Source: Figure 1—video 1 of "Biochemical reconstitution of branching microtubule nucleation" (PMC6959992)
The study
The authors use Xenopus laevis egg extract and purified proteins to study how and where new microtubules are nucleated, and which factors are needed.

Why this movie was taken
It belongs to the first sequential-extract experiment, done in a flow chamber without cells. Microtubules first formed on the glass in a first extract containing Alexa488 tubulin (green). Soluble proteins were washed out, then a second extract with Alexa568 tubulin (red) and RanQ69L, a constitutively active Ran, was introduced and imaged immediately. Green therefore reports tubulin from the first extract and red reports tubulin from the second, both polymerised and free. Vanadate was present to stop microtubules sliding on the glass. Single panel, two-colour TIRF microscopy, one image every 2 s. The printed clock runs from 0 to 26 seconds in the frames supplied; the exact delay between adding the second extract and 0 seconds is not stated. Scale bar 10 µm.

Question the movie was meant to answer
When a microtubule made in the first extract is exposed to the second extract with RanQ69L, where does second-extract tubulin polymerise relative to it, and how does this change over time?

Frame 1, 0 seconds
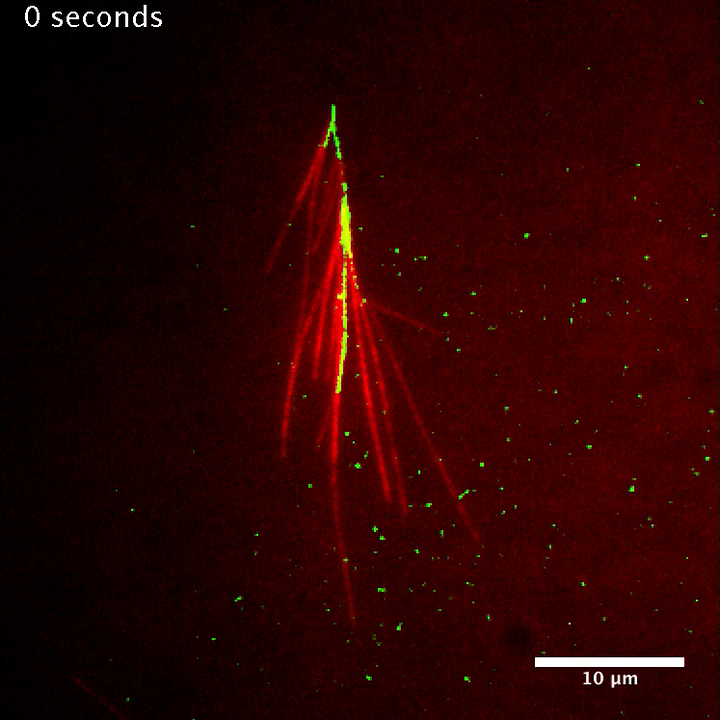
This system rebuilds branching microtubule nucleation outside the cell, with microtubules from a first extract offered as possible templates to fresh cytosol. In other work in Xenopus egg extract, RanGTP frees spindle assembly factors such as TPX2 and augmin from importins (PMC10318467), and they help place the γ-tubulin ring complex on the side of an existing microtubule. Daughters then grow at shallow angles with the mother's polarity, as in spindle assembly. None of these factors is labelled here. The two tubulins separate old polymer from new, so the experiment can tell growth from an old end apart from new nucleation along an old wall.

Second-extract assembly is already well under way at 0 seconds. A first-extract structure about 19 µm long, forked near one end and so probably more than one microtubule, carries a fan of Alexa568 microtubules. One continues some 16 µm beyond its far end, as expected for plus-end elongation. Others leave its sides, mostly at shallow angles toward that same end, which fits branching; one diverges steeply. The forked tip's single stem lacks an Alexa568 extension and is probably the minus-end side. Scattered Alexa488 specks, probably residual tubulin on or near the glass, raise no comparable fans. A single frame cannot exclude prior microtubules bundling alongside and splaying.

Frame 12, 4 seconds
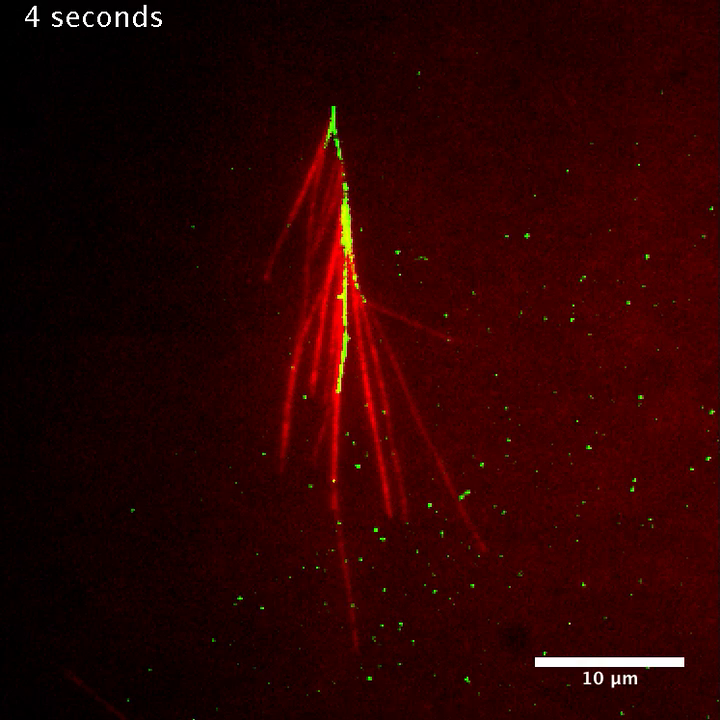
The second-extract microtubules are elongating by adding tubulin at their outer ends, and nearly all are growing the same way. The longest extension gains close to 2 µm in 4 s, while most side branches, including the steep one, gain about 0.5–1 µm. The first-extract mother neither lengthens nor shifts and the branch bases stay in place, so the spread comes from polymerisation rather than sliding. The advancing ends are therefore probably plus ends, and the forked tip, still without an extension, fits the minus-end side.

On the axial extension, a step in Alexa568 brightness marks probably the end of a second microtubule running alongside the first. It moves outward by about 1.5 µm, so parallel microtubules share that path.

No new branch clearly appears. These 4 s thus show growth of existing daughters, not their birth. They strengthen the case for shared polarity, but cannot show whether the daughters were nucleated on the mother's wall.

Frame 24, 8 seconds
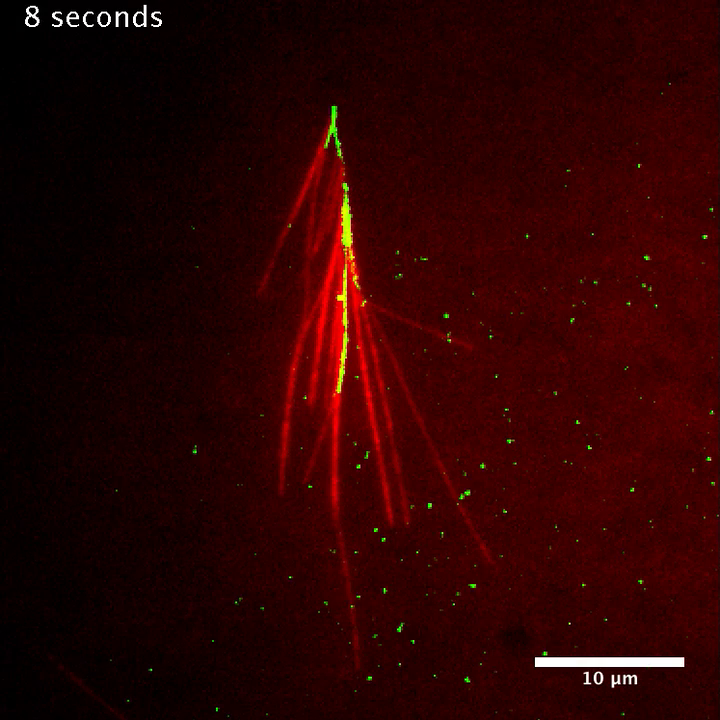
The daughters keep adding second-extract tubulin at their outer ends, so the fan deepens without changing its origin. Over these 4 s the outer curved daughter gains about 1.5 µm and the axial extension about 1.1 µm, while two neighbours on the opposite side gain only about 0.5 µm. That unevenness probably reflects each plus end's own dynamics, since all share the same extract. The Alexa488 mother stays fixed and unextended at its single-stemmed tip, still consistent with a minus end there.

Not every side filament need be a branch. The steep one starts where a short Alexa488 side strand ends, and the outermost daughter near the fork continues from one Alexa488 prong, so both could be elongations of old ends. The two opposite-side neighbours and a long diverging daughter also converge near the end of that side strand. One old end cannot elongate into four microtubules, so branching or bundling is needed for some of them unless the strand hides several old ends.

A separate Alexa568 microtubule, with no Alexa488 template in view, also lengthens by about 1.5 µm near the edge of the field; its origin is unseen. No new branch is clearly resolved.

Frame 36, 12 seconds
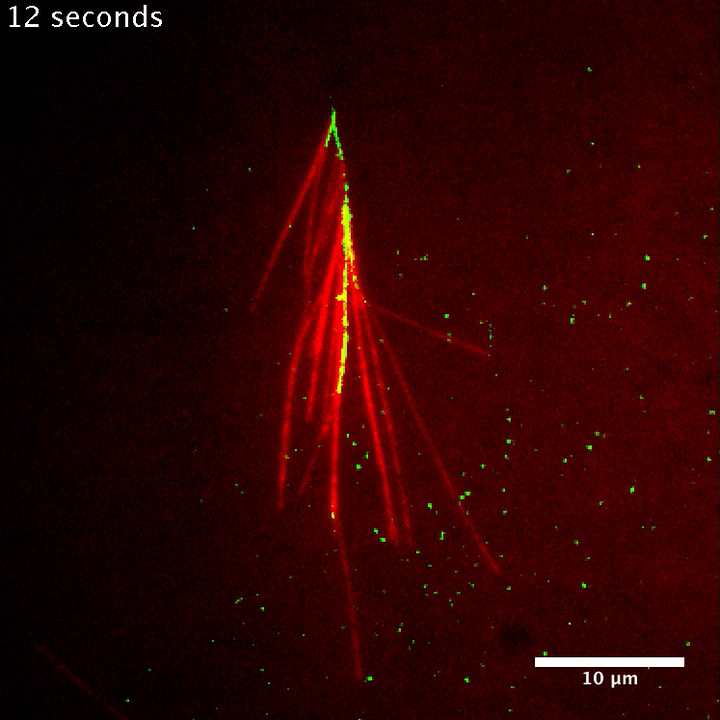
The daughters go on lengthening at their outer ends, but the fast and slow ones have changed places. The two neighbours that lagged before now each gain about 1.4 µm in 4 s, while the axial extension adds only about 0.7 µm. The steep filament, the outer curved daughter, the filament from the fork prong and a short straight daughter inside the curved one each add roughly 0.9–1.3 µm. This supports plus ends that fluctuate independently over seconds, rather than a fixed difference between branched and elongating microtubules.

A brighter stretch now appears on the proximal part of a thin daughter beside the mother's far, presumed plus end, and it stops well short of that daughter's tip. It is probably a second microtubule growing along the first. Alexa568 also rises between the fork prongs and the mother, so the fan may be gaining polymer as well as length. Starting points are hidden in the bundle, so a new branch remains unproven.

An Alexa488 speck sits at the advancing end of the bright second axial microtubule, having moved about 0.5 µm with it in 2 s. Its nature is unknown. The Alexa488 mother neither extends nor slides.

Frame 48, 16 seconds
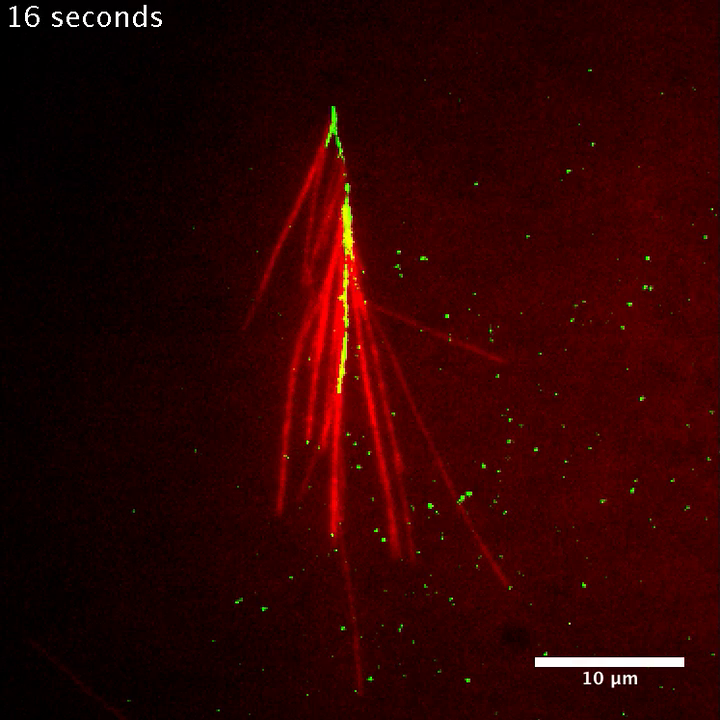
Second-extract plus ends are still adding tubulin, and a new filament begins to stand out from the mother's side. At the lower part of the brightest Alexa488 stretch, above the steep filament's base, an Alexa568 end emerges from the bundle at a shallow angle and advances about 1 µm, from a flank that earlier held no separate filament. It is the best candidate so far for a branch arising during the movie, although its base is buried and an older bundled microtubule peeling away would look alike.

The bright axial microtubule now ends slightly beside the faint leading one, so they are probably close neighbours. Each gains about 1–1.3 µm. The bright stretch on the thin daughter beside the mother's far end moves outward by roughly 0.9 µm while that daughter's own tip barely moves, which supports a second microtubule there. A similar step is clearer on the outer of the two opposite-side neighbours.

The short straight daughter gains about 1.7 µm, the steep and fork-prong filaments about 1.1–1.3 µm, the outer curved daughter only about 0.4 µm. No shrinkage is clear. Alexa488 specks ride at the growing ends of the bright axial and short straight daughters. Incorporated tubulin would stay put in the lattice, so they are probably end-bound. The Alexa488 mother stays fixed.

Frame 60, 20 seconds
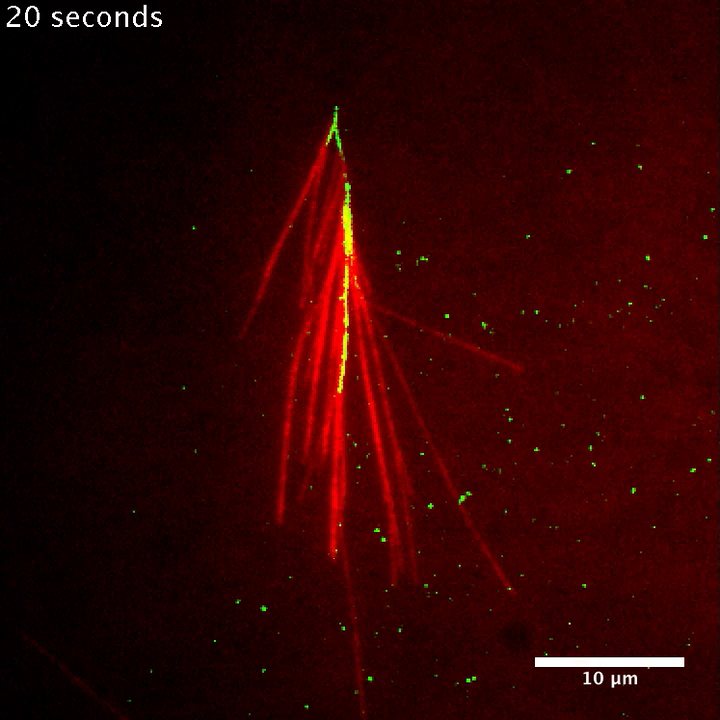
The fan keeps growing at its outer ends, and it is increasingly a set of near-parallel microtubules. The filament emerging beside the brightest Alexa488 stretch advances about 1.3 µm and is now a distinct ridge outside the Alexa488 side strand, heading toward the steep filament's base. That is about 18–20 µm per minute, similar to the established plus ends, so it is growing rather than merely swinging out. It strengthens the case for a new branch, but its birth lies inside the bundle.

The two neighbours speed up, gaining about 1.6–1.9 µm in 4 s, and the step on the outer one advances by about 1.2–1.5 µm. A short daughter beneath the fork prongs adds roughly 1.5 µm, so growth also continues near the mother's presumed minus end. The bright axial microtubule and its faint neighbour each gain about 1.4 µm, the short straight daughter about 0.9 µm, the outer curved daughter about 0.7 µm and the fork-prong filament about 0.6 µm.

On the thin daughter, the bright stretch advances nearly 1 µm and begins to diverge, so it is probably its own microtubule, while the thin tip stays put, probably a paused plus end. The Alexa488 mother neither extends nor slides.

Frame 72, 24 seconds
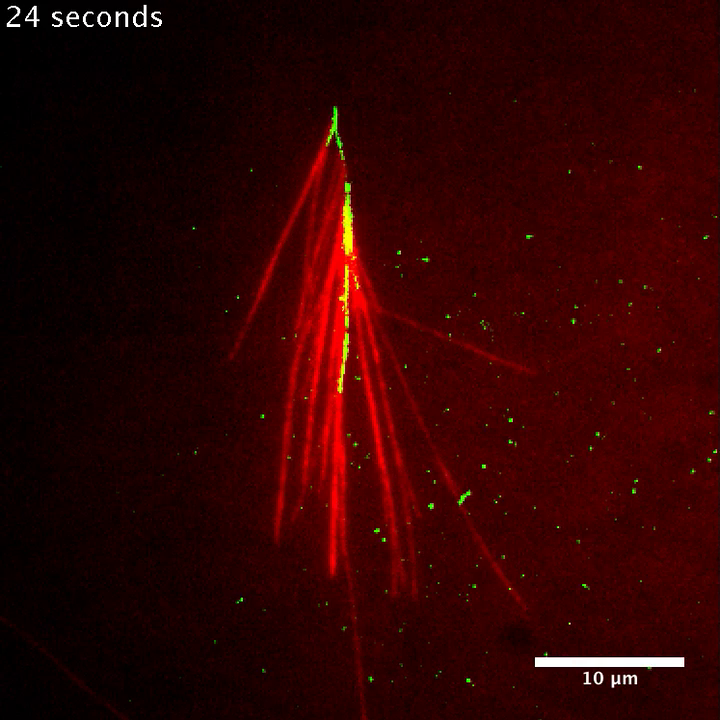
Second-extract plus ends keep elongating, and the fan is filling in as more microtubules become separable within it. The filament that emerged beside the brightest Alexa488 stretch grows about 1.5 µm and meets the base of the steep filament. It started upstream of that base at a shallow angle to the mother, so it is not a follower on the steep filament's path. A young branch is the simplest reading, with peeling from the bundle still possible.

Over these 4 s the fork-prong filament, outer curved daughter, bright axial microtubule and long diverging daughter each gain about 1.1–1.7 µm, and the short straight daughter nearly 2 µm. The two opposite-side neighbours slow to about 0.6–0.9 µm, again consistent with independent fluctuations. The thin daughter that seemed paused now advances about 1.4 µm, so its pause was temporary. The step on the outer neighbour, which moves about 1.5 µm, now ends clearly outside it, so it is probably a separate, diverging microtubule, and the inner neighbour ends as two.

The Alexa488 mother stays fixed and its single-stemmed tip unextended. The separate microtubule gains at least 1.5 µm and reaches the edge of the field, so elongation itself needs no visible first-extract template.

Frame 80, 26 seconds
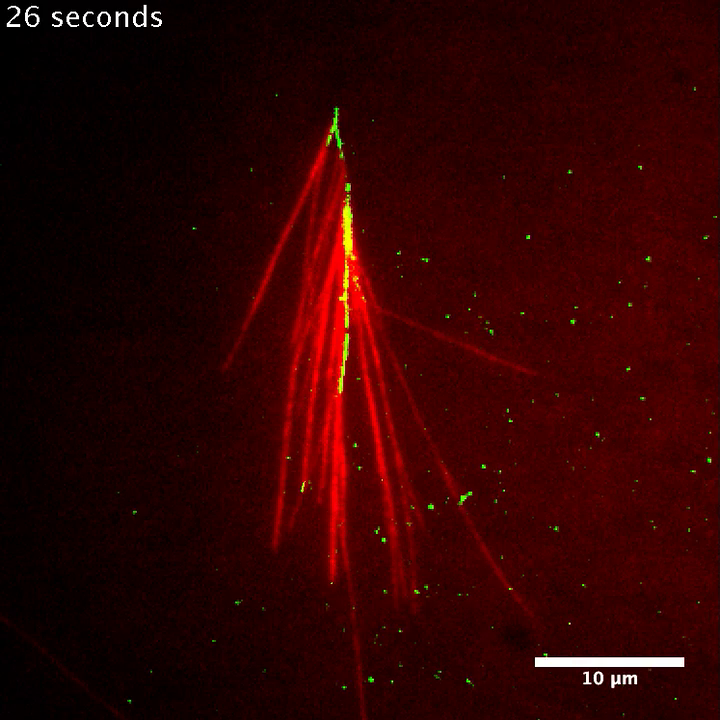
Most second-extract plus ends keep elongating to the end of the movie. In 2 s the fork-prong filament, short straight daughter, long diverging daughter and the short one beside the neighbour pair each gain about 0.6–0.8 µm, and the outer curved daughter and bright axial microtubule about 0.4–0.5 µm. The steep filament barely advances, probably a brief pause. Across the movie, clearly followed ends average about 13–19 µm per minute. That is at or above the 11 µm per minute used for plus ends in egg extract in other work (PMC10881172), and minus ends in purified tubulin grow about half as fast as plus ends (PMC10945504), which supports the plus-end assignment.

A short Alexa488 streak lies at the growing end of the short straight daughter, and a speck again marks the end of the bright axial one. Similar signals rode on these ends earlier, so they are probably end-associated rather than fragments landing by chance. Other specks come and go, and only about four in ten of those at 0 seconds are still in place.

The Alexa488 mother remains fixed. Second-extract polymer thus extends old ends and fans from the mother's sides with largely shared polarity, as branching predicts, although no nucleation event was resolved.

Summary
RanQ69L extract rebuilds the branching nucleation thought to feed spindle assembly, in which existing microtubules template daughters that keep their polarity. By 0 seconds, an Alexa488 structure about 19 µm long already carried an Alexa568 fan. At its far end, second-extract tubulin continued the axis for about 16 µm. Other microtubules left its sides, mostly at shallow angles toward the same end, but some of these probably extend first-extract ends, including the steep filament and the fork-prong filament.

From 0 to 26 seconds, outer ends elongated while the Alexa488 structure and most visible bases stayed fixed, so polymerisation rather than sliding enlarged the fan. Clearly followed ends gained about 6–8 µm, or 13–19 µm per minute. Such speed suggests plus ends. Additional microtubules became separable near existing ones, and Alexa568 signal crossing the region just below the fork rose about 1.4–1.8-fold, so polymer number probably rose. From about 14 seconds a filament emerged from the mother's side at the brightest Alexa488 stretch and reached the steep filament's base by 22 seconds. The single-stemmed tip never extended, as expected for a minus end.

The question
The movie answers partly. Second-extract tubulin polymerises in two places: beyond first-extract ends, seen on the axis and probably at the fork prong and steep side strand, and in filaments leaving the sides toward the presumed plus end. The 0-second frame shows both. Comparing 0, 8, 16 and 26 seconds shows steady lengthening from a fixed origin, and 12–26 seconds shows the fan filling in.

The sides therefore appear to support new microtubules, as branching predicts. The filament emerging at 14–22 seconds is the best candidate for one added during the movie. However, most of the fan predates the first frame, bases overlap, and no birth was resolved, so bundled, peeling or captured microtubules remain possible. The movie cannot identify the factors involved.

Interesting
1. No followed end visibly shrinks in 26 seconds, and the separate microtubule without a visible template grows at about 16 µm per minute, within the fan's range. About ten ends were followed for over 4 minutes of growth in total. A model based on egg-extract values uses 0.03 catastrophes per second (PMC10881172), which would predict about eight. RanQ69L extract may suppress catastrophe regardless of origin. Moderately sure, from few ends in one field. Test: track many ends for minutes, with and without RanQ69L, using EB1.

2. Many daughters seem to converge on the brightest Alexa488 stretch and the side strand below it, with fewer along the distal part, and the late filament emerges there too. An Alexa488 gap above that stretch appears bridged by Alexa568, so the "mother" may be several microtubules. Older lattice, bound factors or hidden old ends could concentrate daughters there. Low confidence, because bases overlap. Test: use sparse single mothers with labelled TPX2, augmin and γ-tubulin.

3. Alexa488 specks ride on some growing ends. One marks the bright axial microtubule's end in most images from 10 seconds on and moves about 5 µm with it; the short straight daughter's end carries one several times. Incorporated tubulin would stay behind, so something Alexa488-labelled may stay bound at the end, such as a leftover tubulin oligomer or fragment. Confident of the tracking, low confidence in the cause. Test: omit Alexa488 tubulin, or label EB1 separately.

4. The probable end extensions already differ at 0 seconds: about 16 µm axially, 9 µm from the fork prong and 5–6 µm for the steep filament. Similar later growth suggests staggered restarts or earlier pauses, unless the short ones are branches. Low to moderate confidence. Test: image through the extract exchange.

